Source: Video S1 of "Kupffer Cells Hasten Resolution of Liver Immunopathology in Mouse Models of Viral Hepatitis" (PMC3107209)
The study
The authors use mouse models of viral hepatitis, including transgenic mice that replicate hepatitis B virus (HBV) in hepatocytes, to ask what Kupffer cells (KCs, the resident macrophages of the liver sinusoids) do when virus-specific CD8 T cells are present in the liver.

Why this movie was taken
To watch transferred T cells in the liver of a living, anaesthetised mouse by intravital fluorescence microscopy. The mouse is an HBV transgenic animal given bone marrow expressing GFP, so KCs and circulating white blood cells are both green; green alone does not separate them. Rhodamine-labelled beads (red) were infused 15 min earlier, and Hoechst-labelled HBV-specific effector CD8 T cells (blue) 5 min earlier. No KC-depleting treatment is mentioned. Single panel showing periportal liver sinusoids. The printed clock runs from 0 to about 23.4 s over 465 frames (about 0.05 s apart). Scale bar 50 µm.

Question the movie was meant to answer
How do the transferred CD8 T cells behave in the liver sinusoids, and what, if any, is their relation to KCs?

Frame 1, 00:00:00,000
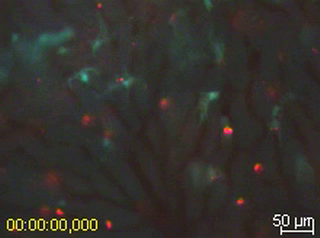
In the liver, portal blood seeps through sinusoids, capillaries between plates of hepatocytes lined by fenestrated endothelium. Kupffer cells sit inside these channels, and in mouse liver they are known to be dense near the portal end, where they clear particles from incoming blood. In this mouse the hepatocytes also replicate HBV, so the infused effector CD8 T cells enter an organ that presents their antigen. The experiment asks whether those cells flow through, slow or stop, and whether Kupffer cells have any part in it.

The sinusoids appear as narrow dark channels between the hepatocyte plates. Several GFP-positive cells are branched or elongated, a shape that suggests resident Kupffer cells more than round, circulating leukocytes, though GFP alone cannot settle this. Small rhodamine spots lie on some of them, including one of the branched cells, consistent with bead capture in the 15 minutes since infusion. Other bright spots have little or no visible GFP body; they may be beads held by out-of-focus or weakly labelled cells, or lodged in the vessel.

I cannot confidently separate Hoechst-labelled T cells from the GFP cells here, and one frame cannot distinguish arrested cells from moving ones. This is the baseline against which movement can be judged.

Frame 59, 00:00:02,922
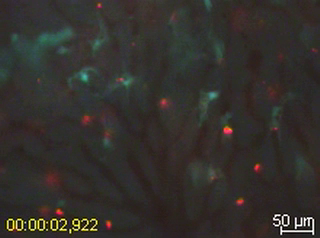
The first transferred CD8 T cell to enter is carried through by the blood without stopping, although its path brings it right up to a probable Kupffer cell. A Hoechst-bright cell enters at 1.6 s from the edge of the field nearest the scale bar and runs up a sinusoid at about 0.6-0.7 mm/s, each short streak being its travel during one exposure. At 1.81-1.86 s it reaches the foot of a GFP cell that carries small beads, turns there into a side branch, and goes on with no halt. It then slows to about 0.3-0.4 mm/s and blurs out of the focal plane by about 2.2 s. Meeting a Kupffer cell is therefore not enough, in this instance, to hold a T cell.

A rhodamine bead also ran outward from the point where the channels converge in the first 0.25 s, so some beads still circulate, but the rest hold their positions, as do the branched GFP cells. A faint GFP leukocyte travelling outward slowed on reaching the brightest bead cluster at 2.7 s and is still beside it.

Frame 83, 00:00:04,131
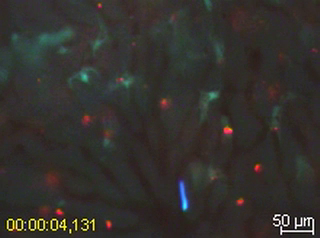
A second transferred CD8 T cell has entered with the blood and is moving very fast. It came in at the edge of the field, where several channels converge, just 0.1 s ago, and its Hoechst signal is now drawn into a streak about 45 µm long but only about one cell wide. A T cell is roughly 10 µm across, so the streak is motion during a single exposure and implies about 0.7 mm/s. That is fast for a sinusoid, but the convergence is probably near a portal inlet, where blood has not yet spread into many branches.

A GFP leukocyte left the same convergence at 3.4 s at up to about 1 mm/s, then slowed outward to 0.1-0.2 mm/s by 3.7-3.8 s before fading from focus near 4 s. Cells arriving here can thus lose most of their speed within 200 µm. The leukocyte beside the brightest beads left at about 3.0 s after a pause of some 0.25 s, leaving the dim, steady GFP body that was there before it, probably a resident Kupffer cell. The branched cells and beads hold still, and no T cell has arrested.

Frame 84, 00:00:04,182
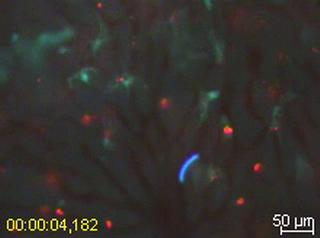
The T cell is being carried out of the convergence and into a branching sinusoid without slowing. Its new Hoechst streak starts almost exactly where the previous one ended, so this is one cell, and its exposure must fill nearly the whole frame interval. That firms up the earlier speed estimate: the arc is about 50 µm long, so after allowing for the cell's own width it moved at roughly 0.8 mm/s. The bend probably follows the vessel as it curves around the hepatocytes. The bright near end of the previous streak suggests the cell briefly lingered there or was coming into focus, whereas the even brightness now implies steady flow.

Travel away from the meeting point of the channels supports a portal inlet, since blood would run toward a central venule. The cell is now heading in the general direction of the L-shaped GFP cell, probably a Kupffer cell, but it is still tens of micrometres short and has made no contact. The GFP cells and beads have not moved.

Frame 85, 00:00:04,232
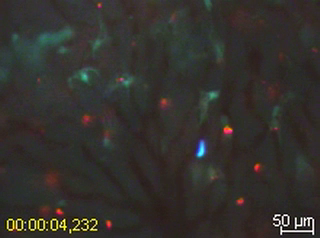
The T cell has braked sharply as it enters the sinusoid leading toward the L-shaped GFP cell. Its Hoechst signal starts where the last streak ended but now spans only about 27 µm; allowing for the cell's own width, it advanced roughly 15 µm, or about 0.3 mm/s, less than half its previous speed. The signal is also brighter, as expected when the same light falls on a shorter path, so real slowing fits better than drifting out of focus. The near end is brightest, suggesting it paused or crept at the turn before moving on.

A T cell nearly fills a sinusoid, so squeezing into a narrower branch probably explains much of this. Brief adhesion to endothelium, or flow resistance from the GFP cell ahead if it lies in the lumen, are other possibilities. The T cell has turned into line with that probable Kupffer cell's stem but remains about 25 µm short, so contact did not cause the braking. The GFP cells and beads stay put.

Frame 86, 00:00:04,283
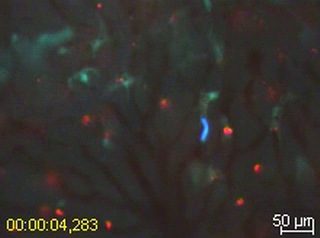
The T cell has sped up again and has now reached the probable Kupffer cell. Its Hoechst streak picks up about where the last one ended and spans roughly 36 µm, and its front moved about 30 µm in one frame, so it is travelling at roughly 0.5-0.6 mm/s. The braking was therefore brief. That weakens the idea that the GFP cell ahead was obstructing flow, and fits better with a short delay at the turn or in a narrow stretch.

The front of the streak now overlaps the lower tip of the L-shaped cell's stem. This is the first possible contact, although the T cell could be passing above or below the stem, since the image is a projection. The streak's even brightness shows no pause during this exposure, so blood is probably still driving it. Its slight bow probably follows the sinusoid wall. Whether the Kupffer cell catches the T cell or lets it slip past is not yet visible; the other GFP cells and beads remain still.

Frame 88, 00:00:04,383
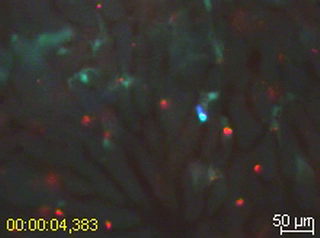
The T cell has stopped at the tip of the probable Kupffer cell's stem, then apparently begun to slip off alongside it. At 4.333 s its Hoechst signal is a compact, intensely bright spot about one cell wide, exactly where the last streak ended, so a cell moving at over 0.5 mm/s was held still for essentially a whole exposure. At 4.383 s the bright spot remains, with a dimmer tail reaching about 15 µm along the stem's flank. This is best read as one cell that dwelt there for most of the exposure and then moved on, although a stretching cell is possible.

Halting right at the stem tip strengthens the case for contact and revives the idea that the Kupffer cell obstructs the lumen. A weak adhesive tether, or a bend or branch there, could also do it. A hold of roughly 0.1 s is probably too short for antigen recognition to have caused it. The GFP cells and beads stay still.

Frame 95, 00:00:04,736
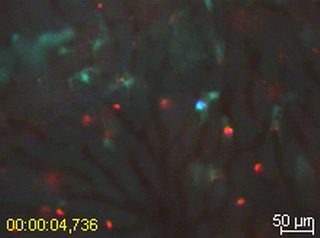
The T cell has slipped off the stem tip and docked farther along the probable Kupffer cell, and this time it holds. Its compact Hoechst body shifted about 19 µm to the bend of the L by 4.434 s and has stayed there for about 0.3 s. Because the whole body moved, the earlier tail was a cell leaving, not one stretching. Stopping twice on the same GFP cell makes real contact more likely, though a projection cannot exclude adhesion to endothelium beside it.

Blood has not stalled generally. While the T cell sat still, a rhodamine bead travelled outward from the convergence along another sinusoid at roughly 0.35-0.45 mm/s, and a GFP leukocyte ran out along a channel between the two at 0.5-0.7 mm/s. Both also support a portal inlet. The T cell is therefore held locally, probably by adhesion, by the Kupffer cell's body narrowing the lumen, or both. The hold is still too brief to show antigen recognition. The bead has now slowed into a compact spot with no clear GFP body beneath it; one frame cannot show whether it has been captured.

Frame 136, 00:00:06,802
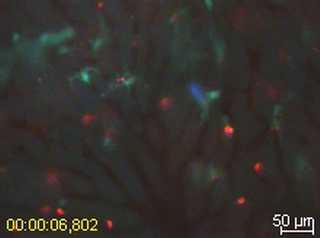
The T cell has broken free of the probable Kupffer cell and been swept back into the blood. Its Hoechst-bright body stayed compact at the bend of the GFP cell until 6.751 s, so the second hold lasted 2.3 s, during which it shifted by only a few micrometres. Release then took no more than one 0.05 s frame: the signal is now a dimmer streak about 30-35 µm long running from the docking site, or roughly 0.45 mm/s, a speed that needs flow, not crawling.

Such an abrupt escape fits weak adhesive bonds giving way, or a plugged cell finally squeezing past the macrophage; the movie cannot yet separate these. The Kupffer cell appears to have delayed the T cell without lasting arrest, and shows no obvious change itself.

The travelling bead crept on to the arched GFP cell by 5.038 s and was gone at 5.089 s, so its slowing did not end in visible capture. Flow continued elsewhere during the hold: one GFP leukocyte crossed from the convergence at about 0.6-0.7 mm/s near 5.1-5.5 s, then slowed toward the edge of the field, and another ran outward at 6.4-6.7 s.

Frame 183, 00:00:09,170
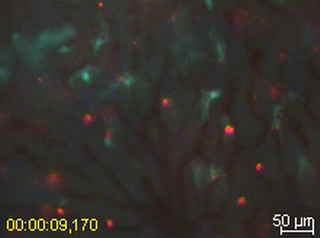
The T cell has been carried off in the outflow, leaving the probable Kupffer cell in place and unchanged. After release it ran onward at about 0.3-0.45 mm/s, and its Hoechst signal spread and dimmed as it went, so it was probably also sinking below the focal plane; a faint haze could be followed to the edge of the field by about 7.15 s. It did not stop again in view, so the earlier dockings delayed its transit without ending it.

The L-shaped cell's GFP extends through the bend where the T cell sat, as it did before the T cell came. That strengthens the case for contact, though a projection still cannot prove it. The cell kept its shape and position, as expected of a sessile macrophage.

A GFP leukocyte seen at 7.608 s had left the convergence at about 0.6-1 mm/s, then nearly halted at 7.8-7.9 s far out along its channel, where no GFP cell is visible, and crept out of the field. An earlier leukocyte slowed along the same stretch, so a narrowing or bend there may slow cells without any visible Kupffer cell.

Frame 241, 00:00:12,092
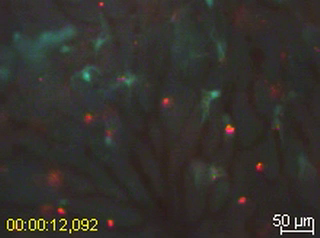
Blood keeps delivering GFP leukocytes, but the sinusoids stay without any detectable T cell, moving or held, for these three seconds. The probable Kupffer cell that held the last one remains in place with its L shape unchanged, and no Hoechst-bright body rests on it or on any other GFP cell. T cell arrivals are therefore sparse at this stage, and the quiet says little about how readily Kupffer cells catch those that do arrive.

One leukocyte shows that other white cells are also delayed here. It left the convergence fast, slowed to about 0.1-0.2 mm/s at 9.27-9.47 s as it passed the compact GFP cell carrying a bead, sped up to about 0.4 mm/s, and almost stopped at 9.67-9.83 s some 40 µm beyond a neighbouring bead before moving on and slowing again near the edge of the field. Its first delay is next to a probable Kupffer cell, the second is not beside any visible one.

The dim GFP body beside the brightest beads persists with its cargo, strengthening its reading as a resident macrophage.

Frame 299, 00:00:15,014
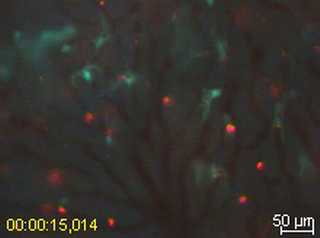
No transferred T cell arrives in this interval, either stopped on a Kupffer cell or passing in an open sinusoid, and about 8 s have now gone by since the docking site was first seen empty. So far, then, one T cell in 15 s passed a probable Kupffer cell without a halt and one docked and left. That shows a hold can be reversed, but not how often arriving T cells are held.

The lull is not a failure of flow. At 13.8-14.2 s two faint GFP leukocytes left the portal convergence, one along a channel running sideways at up to about 0.9 mm/s and the other past the branched GFP cells, and neither lodged.

The L-shaped cell keeps its stem and bend, with no detectable retraction or spreading after the T cell left. That fits a sessile macrophage whose standing shape and surface, rather than a rapid reaching movement, probably provided the obstacle or adhesive site. Macrophage shape changes usually take minutes, so this does not rule out a slower response. The beads also stay put.

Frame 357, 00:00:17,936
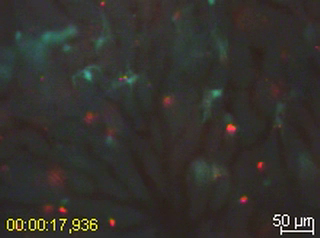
The blood has brought no T cell in this interval, but three GFP leukocytes are being slowed or held at once. The L-shaped cell keeps its stem and bend, with no Hoechst-bright body on it almost 11 s after its docking site was first seen empty, so the single reversible T cell hold still stands alone.

One compact leukocyte sat still for about 0.2 s from 17.53 s in a channel off the convergence with no GFP cell visible under it, then moved outward. A second came up from the convergence at 17.6 s and has since been almost stationary over the broad, dim GFP patch near it, which is why that patch now looks rounder and brighter. A third appeared at about 17.7 s near the bead next to this patch and is creeping toward that bead at well under 0.1 mm/s. Such brief delays are therefore not special to T cells, and at least one occurred away from any visible Kupffer cell. Narrow vessels, adhesion to endothelium or unlabelled obstacles could all contribute.

The branched cells and their beads stay in place.

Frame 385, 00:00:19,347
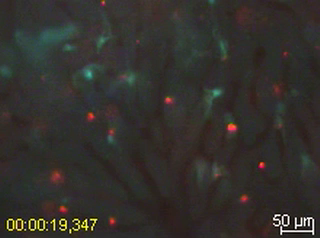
Blood is still carrying GFP leukocytes through the sinusoids, and their stops stay short; no transferred T cell has settled. The leukocyte that sat over the broad patch near the convergence moved off at about 18.1-18.3 s after some 0.5 s, and the patch regained its earlier narrow outline. The one by the bead near it crept past that bead by about 18.4 s.

A further leukocyte came out of the convergence along a channel running sideways at about 0.8 mm/s, stopped dead at 18.44-18.59 s with no GFP cell visible beneath it, then left again at 0.4-0.6 mm/s and slowed once more at the edge of the field. This stop-and-go resembles the T cell's halt at the stem tip, so pauses of a tenth or two of a second need neither antigen nor a visible Kupffer cell. The T cell's hold of over 2 s on the L-shaped cell was much longer than this stop.

The L-shaped cell remains in place, its docking site still without a T cell 12 s after first being seen empty.

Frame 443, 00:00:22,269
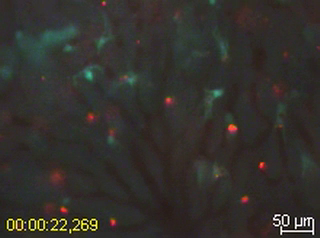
Resident Kupffer cells still hold their places, and no transferred T cell has come through. The docking site on the L-shaped cell remains without one about 15 s after first being seen empty, so the reversible hold of over 2 s is still the only clear one.

Two GFP cells across the field from the L-shaped cell show their form well again. One has fine processes arching from a bright body, and its neighbour has branches around a body carrying what looks like more than one rhodamine bead. They blurred near 19.5-19.8 s while many beads sharpened, then returned by 20.3 s, so focus moved through standing processes and the cells did not grow them. Branching plus bead cargo makes the second cell a strong Kupffer cell candidate; such arms could give passing cells more surface to meet.

During that time a GFP leukocyte travelled outward from near the convergence, passing close to the branched bead-carrying cell at 0.3-0.5 mm/s without a halt, and slowed sharply only at the far edge of the field at about 20.0 s. Blood therefore still flows, and that cell let it pass.

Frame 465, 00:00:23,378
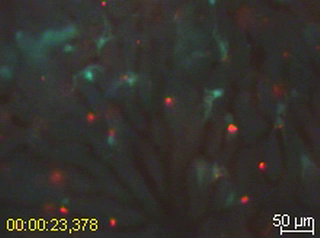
Blood is still delivering white cells at full speed as the recording ends. A faint GFP leukocyte appears near the portal convergence only at 23.327 s and in the next, final frame lies about 30 µm farther on, beside the bead nearest the scale bar. That is about 0.6 mm/s, close to the speed of the T cells in free flow, so its elongated outline is mostly motion during the exposure. The movie ends before it can show whether this cell slows.

No transferred T cell has returned to the L-shaped cell, about 16 s after its docking site was first seen empty. That cell and the bead-bearing, branched cells keep their shapes, as expected of resident Kupffer cells. The movie therefore leaves two T cells: one that ran past a probable Kupffer cell without stopping, and one carried in fast, held for 2.3 s at another, then released. It shows that such docking can be transient, but without Kupffer cell depletion for comparison it cannot show that the macrophage caused it, nor how often it happens.

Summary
Portal blood carries cells and beads through narrow sinusoids, where resident Kupffer cells stand within the stream. Here, branched GFP cells kept their shape and place for 23 s, some with rhodamine beads, as expected of sessile macrophages. Two transferred T cells came through. The first (1.6-2.2 s) ran at up to 0.7 mm/s to the foot of a bead-bearing GFP cell, turned there and went on without a halt. The second entered from the likely portal inlet at 4.03-4.08 s at about 0.7-0.8 mm/s, slowed at a turn (4.23 s), sped up, and reached the stem of an L-shaped GFP cell at 4.28 s. It stopped at the stem tip at 4.33 s, slipped along it, and docked at the bend from 4.43 to 6.75 s. By 6.80 s it was being swept onward, and it faded toward the field edge by about 7.15 s. A bead and GFP leukocytes moving in other channels during the hold show that flow had not stopped. Leukocytes kept passing to the end, several pausing briefly, but no further T cell was detected and the L-shaped cell did not visibly change.

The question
The movie answers partly. Transferred T cells travel fast with the blood; one passed a probable Kupffer cell unchecked, and one stopped twice, for about 0.1 s and then 2.3 s, on another before release. The association is local and reversible here. Two T cells cannot show how often they dock, or whether they prefer Kupffer cells to bare endothelium. GFP leukocytes also paused for 0.2-0.5 s, some where no GFP cell was visible, so a short stop alone is weak evidence for a Kupffer cell effect. GFP and shape suggest, but do not prove, a Kupffer cell, and a projection cannot prove contact. The study's companion movies count a T cell as adherent only after 30 s or more, a criterion this 23 s recording cannot test. Without depletion or an antigen-negative control, neither cause nor antigen dependence is tested.

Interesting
1. The second T cell stopped, slid about 19 µm, stopped again and left within one frame. This could mean weak adhesive bonds, or a cell wedged past a macrophage that narrows the lumen. The sequence is clear; the mechanism is a guess. Later work found effector CD8 T cells docking on platelets attached in liver sinusoids (reviewed in PMC7527534), and platelets are unlabelled here. Adhesion blockade, T-cell-sized inert beads, and 3D imaging with labelled plasma and platelets would separate these.

2. The GFP cell that held a T cell carried no visible bead, while the one a T cell ran past did. Particle capture and T cell docking may depend on different sites or exposure to flow, or the beads of the first may be out of focus. With one cell of each kind, confidence is low. Count beads and docking events per cell, with a Kupffer marker such as F4/80 or CLEC4F.

3. GFP leukocytes repeatedly slowed or stopped along the same outer stretch of one channel, where no GFP cell was seen. Narrowing, a bend out of the focal plane or an unlabelled cell could explain it. The slowing is clear, its cause unknown. Several fixed beads also have little or no GFP body, so GFP may miss host Kupffer cells that survived transplantation. Staining the same field for Kupffer and endothelial markers would show whether hidden cells account for both.

